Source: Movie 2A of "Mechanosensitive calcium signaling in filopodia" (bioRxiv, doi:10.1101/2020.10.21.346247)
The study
The authors use optical tweezers to pull on single filopodia (thin, actin-rich membrane projections) of cultured human cells, and image calcium inside them under different conditions.

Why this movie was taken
It is an example of a pulling experiment on a wild-type HEK-293 cell. The cell expresses mApple-myosin X (red), which induces filopodia and usually clusters at their tips, and the calcium sensor GCaMP6f (green, brighter when calcium rises). A fibronectin-coated microbead held in an optical trap is attached to the tip region of one filopodium; the microscope stage is moved to carry the cell away from the trap, at about 5 nm/s in these experiments. Left panel: bright field, green and red combined. Right panel: green only. Recorded at 2 frames per second for 5 min 30 s; the printed clock runs from 0 to 330 s. This file has 133 frames, so about 2.5 s apart if evenly spaced. The exact times when pulling starts or stops are not given for this movie. No scale bar.

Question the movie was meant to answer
Does calcium in a filopodium change while it is mechanically pulled, and if so, when and where?

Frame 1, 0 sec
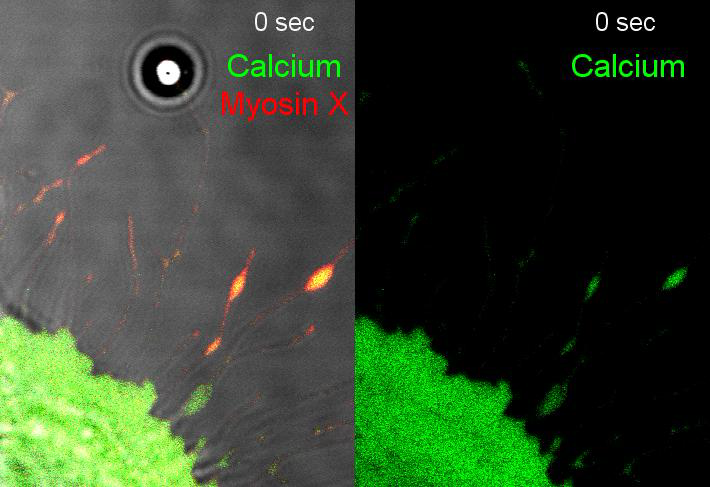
This HEK-293 cell has covered its edge with filopodia, thin membrane tubes around bundled actin whose barbed ends point to the tip. Myosin X walks toward those ends; in other work it binds integrins and helps activate them at filopodial tips, although it is not needed to transport them there (PMC8456781). Active integrins can bind fibronectin, so the bead's coating probably engages them and links the trap through adhesion proteins to the actin core, while retrograde actin flow pulls back toward the cell. Moving the cell away will load this chain, and GCaMP6f will test whether the load opens a calcium route, perhaps channels in the filopodial membrane, or whether calcium arrives from the cell body.

For now the filopodium reaching the bead looks lightly loaded: it follows a curved path from the cell margin rather than a taut line. It carries only sparse myosin X and a faint, broken GCaMP signal, slightly clearer beside the bead, so I see no calcium wave along it at this point. Neighbouring, unpulled filopodia hold myosin X in shafts and spindle-shaped swellings. GCaMP is strongest in those swellings and in the cell body, but these also contain more cytoplasm and more sensor, and myosin X is bright in the swellings too. That brightness alone does not show raised calcium; changes over time within one filopodium will be the better evidence.

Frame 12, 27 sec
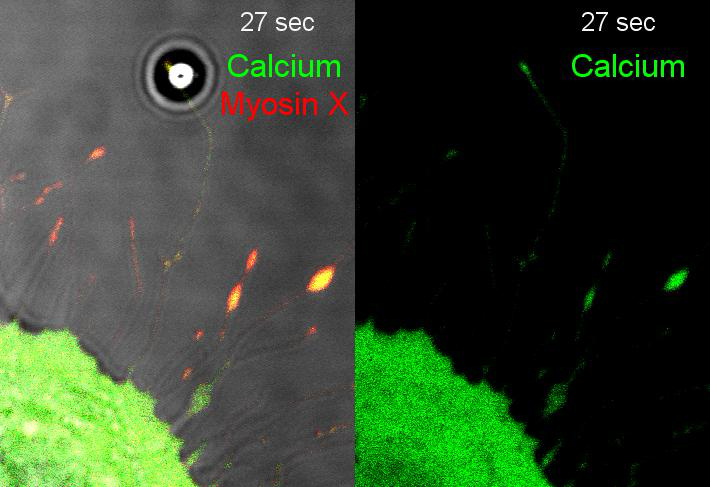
Calcium now appears to be rising inside the held filopodium, and the tip is the likely source. GCaMP stays faint and broken through 22 s; by 27 s it is bright at the tip beside the bead and weaker but continuous down the shaft, fading toward the base. The cell body and unpulled filopodia show no matching rise, which argues against a cell-wide wave. Myosin X does not brighten along this shaft in parallel, so extra cytoplasm or a focus shift is a poor explanation.

The bead shifts sideways relative to the tip between 17 and 22 s, just before the calcium rise, so the load on their adhesion may have changed. Membrane tension or force through integrins could then open calcium channels near the tip, with calcium or calcium-bound sensor diffusing down the shaft; the channel is a guess. The shaft is still bent, so high tension along its whole length is not evident. Later frames must show whether the rise lasts.

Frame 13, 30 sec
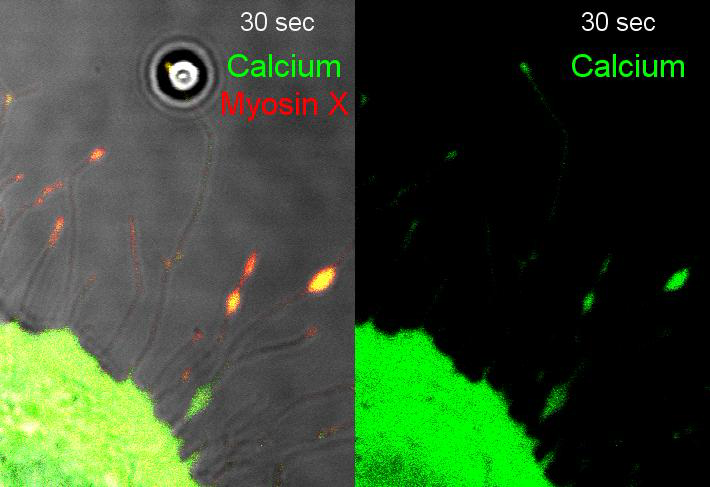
The cell body now seems to join in: its GCaMP signal brightens almost everywhere, by about a third within 3 s, while the held filopodium dims slightly along its shaft and keeps its clearest signal at the tip. The focal plane shifts between these frames: the bead changes and the filopodia gain bright-field contrast. Unpulled filopodia brighten too, their swellings by roughly a fifth to a third, and the myosin X in those swellings, which does not report calcium, rises by about a tenth. Part of the rise is therefore optical, and a true cell-body calcium increase needs later frames to confirm it.

If part of it is real, the order is tip first, cell body second, but no bright front is seen crossing the faint filopodial base. Calcium from so thin a tube could hardly fill the cell body by diffusion alone; release from the endoplasmic reticulum, or entry through the body's own membrane, would be needed. The body may also be oscillating independently. The tip had already brightened at 27 s, before this shift in the rest of the field, so focus is a weaker explanation for that rise.

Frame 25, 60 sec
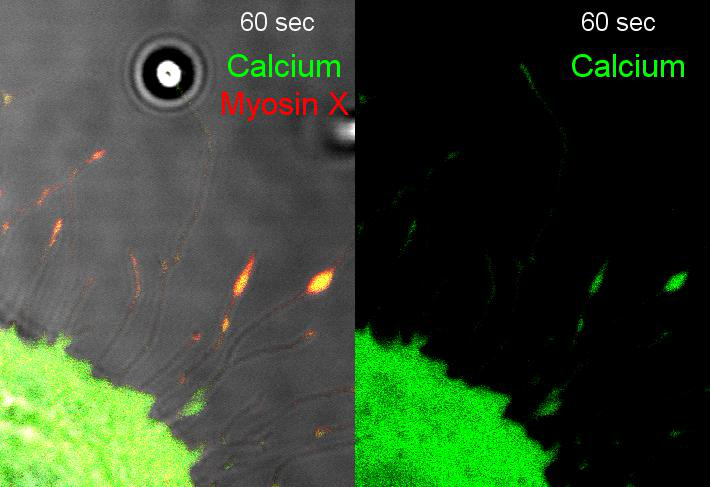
The held filopodium fires a strong, brief calcium transient of its own. GCaMP is faint along it at 45 s, brilliant at 50 s from the tip through the bend and fading toward the branch near the base, then nearly back to baseline at 55 and 60 s. That gradient suggests entry near the tip, then diffusion down the shaft, with membrane pumps probably clearing calcium from this tiny volume.

Unpulled filopodia do not flash, and the bead's focus looks steady from 45 to 55 s, so the source is local. The cell body fluctuates without following the flash, which weakens my earlier "tip first, cell body second" order and makes the 27 s rise more credible.

The bead again shifts relative to the tip, between 40 and 45 s, before the flash. Changing load on the adhesion may gate tip channels, though two coincidences do not prove it. The shaft remains bent, so whole-length tautness seems unnecessary.

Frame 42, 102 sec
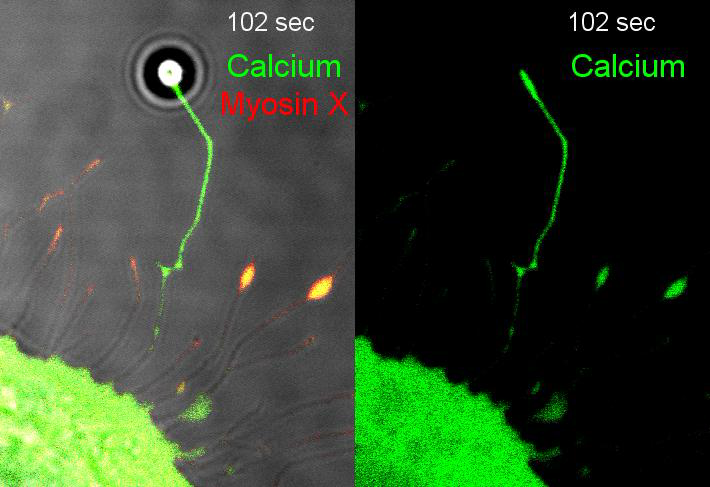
The held filopodium fires a second, more extensive calcium transient, again on its own. GCaMP stays low along it from 60 to 80 s, strengthens slightly at the tip and upper shaft by 87 to 100 s, and by 102 s is brilliant from the bead to the branch, fading before the cell margin. The jump takes less than one 2.5 s frame step here. A faster recording of the same event from this study shows the tip and upper shaft lighting together at about 101 s, the branch about half a second later and the base by 102 to 103 s. Calcium therefore runs from tip to base. Neither the cell body nor unpulled filopodia brighten, so it is probably entering through this filopodium's own membrane, at or near the tip; diffusion could carry it down the shaft at this speed, but successive opening of shaft channels would look similar.

Steady separation is visible only from about 60 s, when unpulled filopodia begin to move away from the bead about twice as fast as before; the cell margin also retracts. Stage pulling therefore probably begins near then, about 40 s before this transient, and the two earlier tip rises came before it. The kink has moved about a tenth further from the bead while the branch keeps pace with its neighbours, so the stretch seems concentrated in the tip segment, with kinks perhaps anchored to the glass. The bead jolts at 67 s as a particle passes, with no flash afterward, which weakens my link between bead shifts and calcium entry; slowly building load may fit better.

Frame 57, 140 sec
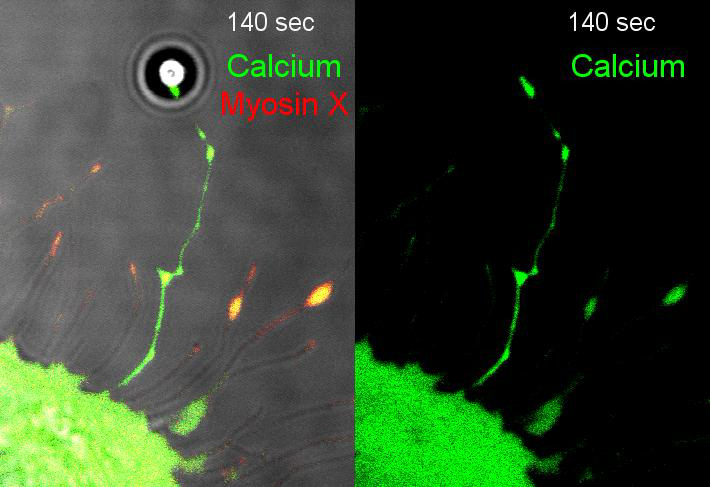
The held filopodium now keeps its calcium high instead of clearing it within seconds, so my "second transient" at 102 s is better called a sustained elevation. GCaMP stays bright from bead to branch through 127 s, while the signal near the base strengthens, becoming nearly continuous to the cell margin by 135 s. Neither the cell body nor unpulled filopodia rise in step. This fits lasting entry through the filopodial membrane, with calcium spreading toward the cell body, though channels nearer the base could also open.

After 127 s the distal shaft changes shape. By 140 s it is thin, with a near-gap behind the bright tip and beads at the kink. I suspect tension is pearling the membrane tube and squeezing cytoplasm into swellings and the base, perhaps because calcium or force has weakened the actin core. Signal there therefore mixes calcium with sensor volume. An unpulled swelling also slides cellward without a flash, probably carried by retrograde flow.

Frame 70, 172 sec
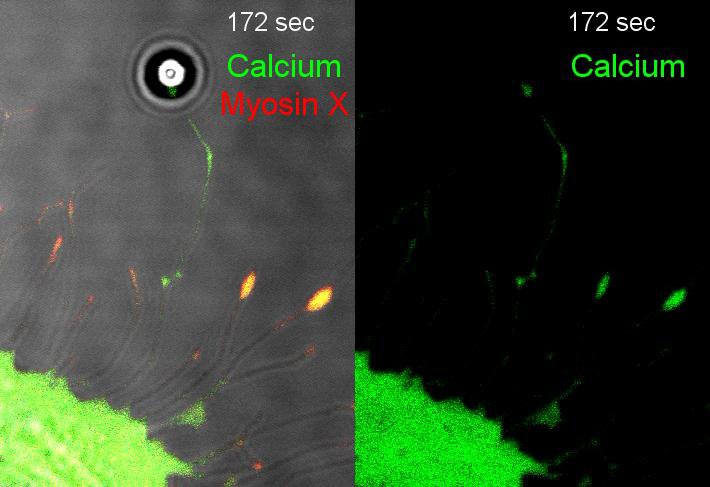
The held filopodium is ending its long calcium elevation, and the decline is staggered. GCaMP drops at the tip first, from about 145 s, while the shaft and base stay bright to 155 s. The basal segment then fades abruptly by 162 s, and the branch swelling and distal kink fade last, with a brief rebound at 167 s before the low at 172 s. Entry near the tip probably weakened first, with membrane pumps and diffusion into the cell body clearing the rest; swellings should empty more slowly because they have less membrane per volume. Some sensor-containing cytoplasm may also have left the shaft.

The beads behind the tip have merged into a thin continuous line by 155 s, so the pearling was partly reversible. The bead swings away from the cell between 147 and 155 s and is back by 157 s, perhaps altering load, but the tip had begun to dim before it moved. The cell body and unpulled swellings are still brightening when the base fades; they dim only after 165 s, together, so they do not explain the basal fall.

An unpulled swelling slides back outward, joining its myosin X-rich tip without a flash, so retrograde flow alone cannot explain its earlier movement.

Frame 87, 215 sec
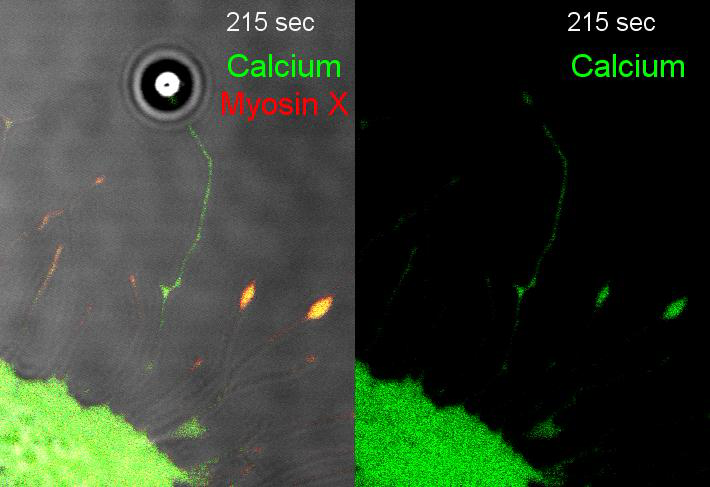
The held filopodium now fires a run of short calcium pulses, and the tip takes little part. GCaMP rebuilds at the kink and branch by 180 s, lights the shaft and base to the cell margin at 182 s, falls by 185 s, then returns at 187 to 195, 200, 207 and 212 s, with dips at 197, 202 and 210 s and a low at 215 s. Whole segments brighten and fade between neighbouring frames, so faster pulses may be missed. Such quick reversals fit channels opening and closing with fast pumping, and are hard to explain by cytoplasm moving in and out. The spot beside the bead only fades. My tip-entry model is therefore too narrow: channels along the shaft or near the branch probably open too, unless calcium from the tip passes unseen. The signal weakens toward the cell margin, and neither the cell body nor unpulled filopodia pulse with it, so a supply from the body is unlikely.

Meanwhile the bead steps cellward between 182 and 185 s, changes focus, and then travels along with the kink and the neighbouring filopodia. The tip segment, which had lengthened by about a quarter since 50 s, stops stretching. If the trap still holds the bead, load is rising as the bead is dragged off centre; if the bead has slipped out, load has fallen. In other work, pulled myosin X filopodia commonly end by withdrawing the bead from the trap (PMC6689027). Pulses continue either way, so each one need not mark a new step in load.

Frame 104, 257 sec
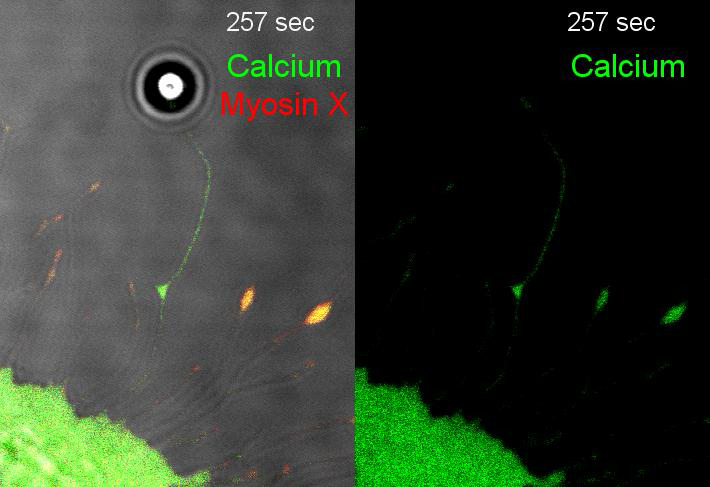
The held filopodium keeps pulsing, and calcium now reaches its base more strongly. After the low from 215 to 220 s, the shaft and branch are bright again by 222 s, and a swelling near the cell margin brightens and enlarges by 225 to 227 s, with a thread reaching the body. The signal wanes by 242 s, refills to the body at 245 s, almost vanishes at 250 s, returns weakly in shaft and branch at 252 to 255 s and dims again by 257 s. Calcium probably enters along the shaft and spreads cellward, though cytoplasm moving into the swelling may add sensor. The tip has fallen to about half its level in the first 20 s, a larger loss than in an unpulled swelling, so sensor loss or its place beneath the bead may hide calcium there. The cell body and unpulled filopodia do not pulse; they dim slowly to about 240 s as bright-field contrast and myosin X signal also weaken, which points to focus.

The filopodium also changes shape in two abrupt steps. A bend in the mid-shaft straightens between 215 and 217 s, and the sideways step at the branch vanishes between 252 and 255 s as the branch jumps toward the bead. Attachments to the glass probably let go under tension directed toward the tip, redistributing load; the distal kink keeps its place. At 240 s the bead shifts back away from the cell, as if the trap still tugged on it. Calcium rises around both shape changes are no larger than the other pulses, so release need not trigger them.

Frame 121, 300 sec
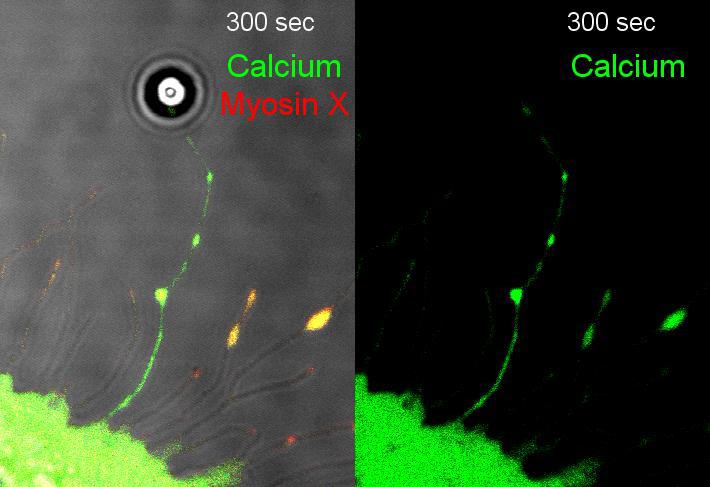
The held filopodium fires another set of calcium rises, and these fill its base most strongly. GCaMP recovers in the branch and shaft at 262 s, strengthens from 272 s and becomes continuous to the cell margin by 280 s; the base dips at 287 s and fills again at 290 s, while the tip stays dim. This supports entry along the shaft or branch with spread cellward. By 282 s the distal shaft pearls again, partly smooths by 287 to 290 s, and is a thin thread joining swellings by 300 s. Cytoplasm probably shifts into these swellings and the base, so their brightness again mixes calcium with sensor volume.

The cell body also brightens, but steadily through the whole interval and from before the base lights up, so the order gives no support for filopodial calcium triggering it. Unpulled swellings brighten by half or more at the same time, their myosin X rises slightly, and bright-field contrast sharpens in parallel. Drifting focus therefore probably explains much of this slow rise, although some body-wide calcium increase remains possible. The held filopodium's pulses do not follow that trend.

The distal kink stays in place beside the bead. A neighbouring swelling slides cellward, leaving myosin X at its tip, without a flash of its own.

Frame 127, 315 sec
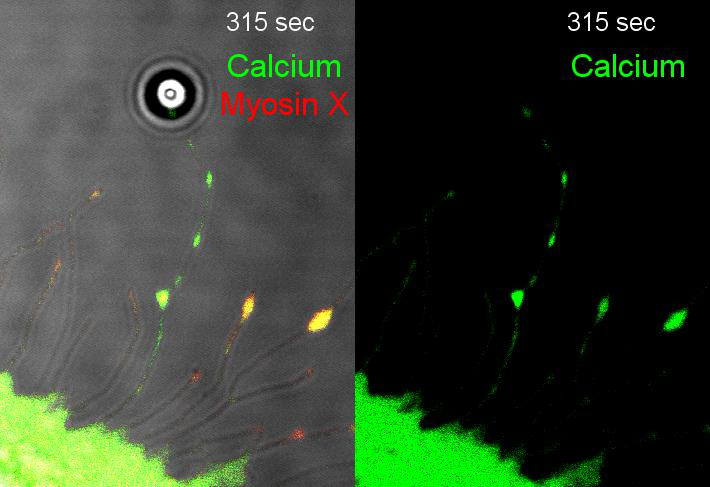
The held filopodium ends this calcium elevation from its branch toward the cell. GCaMP thins just cellward of the branch swelling by 302 to 305 s, while the lower base stays bright until 307 s, with a small bead in it. The whole base then falls abruptly by 310 s, and a weak recovery at 315 s is too small to call a new episode. This order suggests entry near the branch weakened first, with pumps and diffusion into the body clearing the rest. Cytoplasm draining cellward could produce a similar sequence.

The branch and shaft swellings remain bright on a broken thread, probably holding sensor and trapping calcium behind narrow necks, while the tip stays dim. The cell body stays bright as the base empties, so it does not simply fill the filopodium, nor does it need continued filopodial calcium to stay high.

A neighbouring unpulled swelling slides outward to join its myosin X-rich tip without a flash, so cytoplasmic redistribution alone does not require a calcium rise.

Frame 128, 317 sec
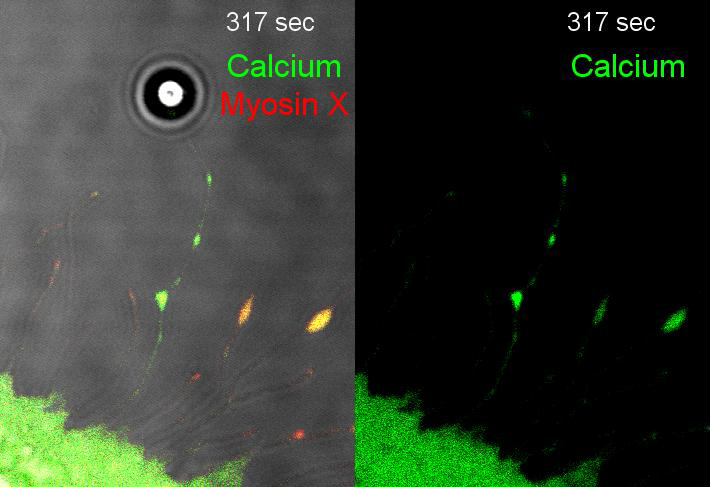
The whole cell now reads dimmer, and this is almost certainly a focus change rather than a coordinated fall in calcium. GCaMP drops within about 2 s in the cell body, in unpulled filopodia and their swellings, and beside the bead, while the bead's centre changes and the filopodia lose bright-field contrast. Myosin X in the largest unpulled swelling drops by nearly a fifth in the same step, although it does not report calcium. The GCaMP fall is somewhat larger, about a third, so a small body-wide calcium decline could still contribute. The slow cell-body brightening that came before, which ran alongside rising bright-field contrast, is likewise poor evidence that filopodial calcium spread into or triggered the body.

The held filopodium keeps its bright branch and shaft swellings on a thin thread, so they probably still hold concentrated sensor, with calcium perhaps raised. Its base weakens about as much as its unpulled neighbours do, so the slight recovery at 315 s has not grown into a new episode.

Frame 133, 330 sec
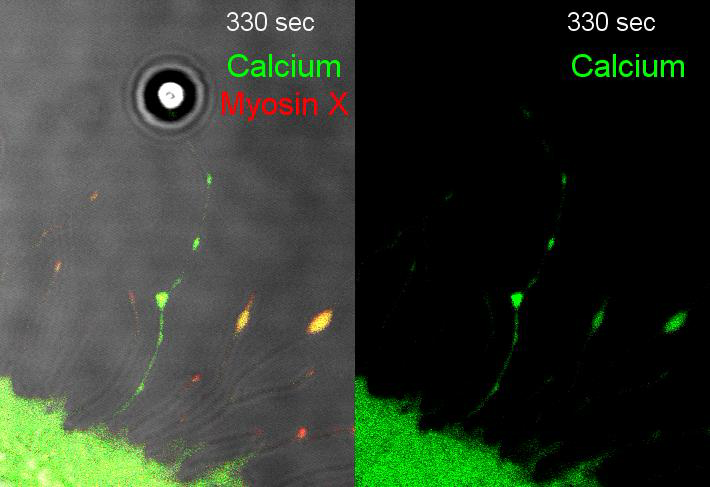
The held filopodium is refilling its base with calcium signal as the movie ends, modestly and unevenly. GCaMP between the branch and the cell margin strengthens by 322 s, slips back at 325 s and is nearly continuous to the body by 330 s. The cell body and unpulled swellings do not brighten in step, and the bead's focus looks similar, so entry near the branch with spread cellward remains likely. Sensor-rich cytoplasm draining from the branch swelling could add to it. The recovery I discounted at 317 s may therefore have been the start of a weak new rise, partly hidden by the focus change.

The branch and shaft swellings persist on their thin thread, and the tip stays dim. A neighbouring swelling again slides cellward from its myosin X-rich tip without a flash.

Over the whole movie, repeated calcium pulses occur mainly in the held filopodium, starting at the tip and later favouring shaft and base. The first two tip rises came before the cell began to separate steadily from the bead, and the large elevation about 40 s after. This supports force-linked entry through the filopodial membrane, but without force readings or channel block it does not prove it, and attachment to the bead may contribute to the early rises.

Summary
This HEK-293 filopodium is an actin-cored membrane tube whose tip region probably grips the fibronectin bead through integrins. Stage motion loads that link, and GCaMP6f reports calcium that probably enters through the filopodium's own membrane. The held filopodium was faint at 0 s, rose weakly from its tip at 27 s and flashed briefly at 50 s. Steady separation of cell and bead became visible only from about 60 s. At about 101 s calcium jumped and ran from tip to base within about 2 s; it stayed high, with the tip fading from 145 s and the swellings last, by 172 s. Between 182 and 212 s it pulsed every few seconds, and further pulses followed from 222 to 250 s and 262 to 310 s, favouring shaft, branch and base; a weak rise was under way at 330 s. From about 140 s the tube thinned and beaded, partly recovered, then held lasting swellings by 300 s, so late brightness mixes calcium with sensor volume. The tip segment lengthened by about a quarter between 50 and 180 s. After a step at 185 s the bead moved with the cell and the stretch stopped growing: either the filopodium was dragging the bead off the trap centre, raising load, or the bead was escaping. Its shift back at 240 s suggests the trap may still have tugged on it.

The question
Partly answered. Calcium does change in the held filopodium, as repeated, mostly local rises. They start at the tip (27 and 50 s), sweep from tip to base at 101 to 103 s, and later favour shaft and base (from 182 s). Neighbouring unpulled filopodia and the cell body do not pulse with it; their slow brightness changes, including the rise up to 315 s, track focus. The large elevation begins about 40 s after steady separation starts, which fits slowly building load. But the two early tip rises precede that separation, so bead contact, small bead shifts or spontaneous activity may suffice for them. In companion recordings from the study, a pulled shaft in calcium-free medium stays dark, supporting entry from outside, while a filopodium without a bead flashes beside an unloaded, bead-carrying one, so a flash need not mean trap pulling. Force and pulling times are unmarked here, and no channel is blocked. The link to tension is therefore plausible, not proven. L-type calcium channels, known to act in filopodia downstream of integrins (PMC5146291), are one candidate.

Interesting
1. The held tube pearls during or after high calcium (140, 282 to 300 s). Tension, or calcium weakening the actin core, could drive this. I am confident of the shape change but not of its cause. Imaging F-actin and a membrane volume marker during pulling, with and without external calcium, would test it.

2. Calcium shifts from tip to shaft and base, and one long elevation gives way to pulses a few seconds apart, while the tip fades to about half its starting level. Tip channels may inactivate, force may redistribute as the shaft straightens in steps at 217 and 255 s, or sensor may leave the tip. I am confident of the pulses and moderately sure of the shift. A ratiometric sensor imaged faster with simultaneous trap force, plus local channel block, would separate these.

3. In an unpulled neighbour, a sensor-filled swelling slides cellward and back to its myosin X-rich tip without a flash (140 to 172, 300 to 315 s). Cytoplasm may move between retrograde flow and outward transport or pressure. I am confident of the movement; actin speckles and motor-dead myosin X would test the mechanism.

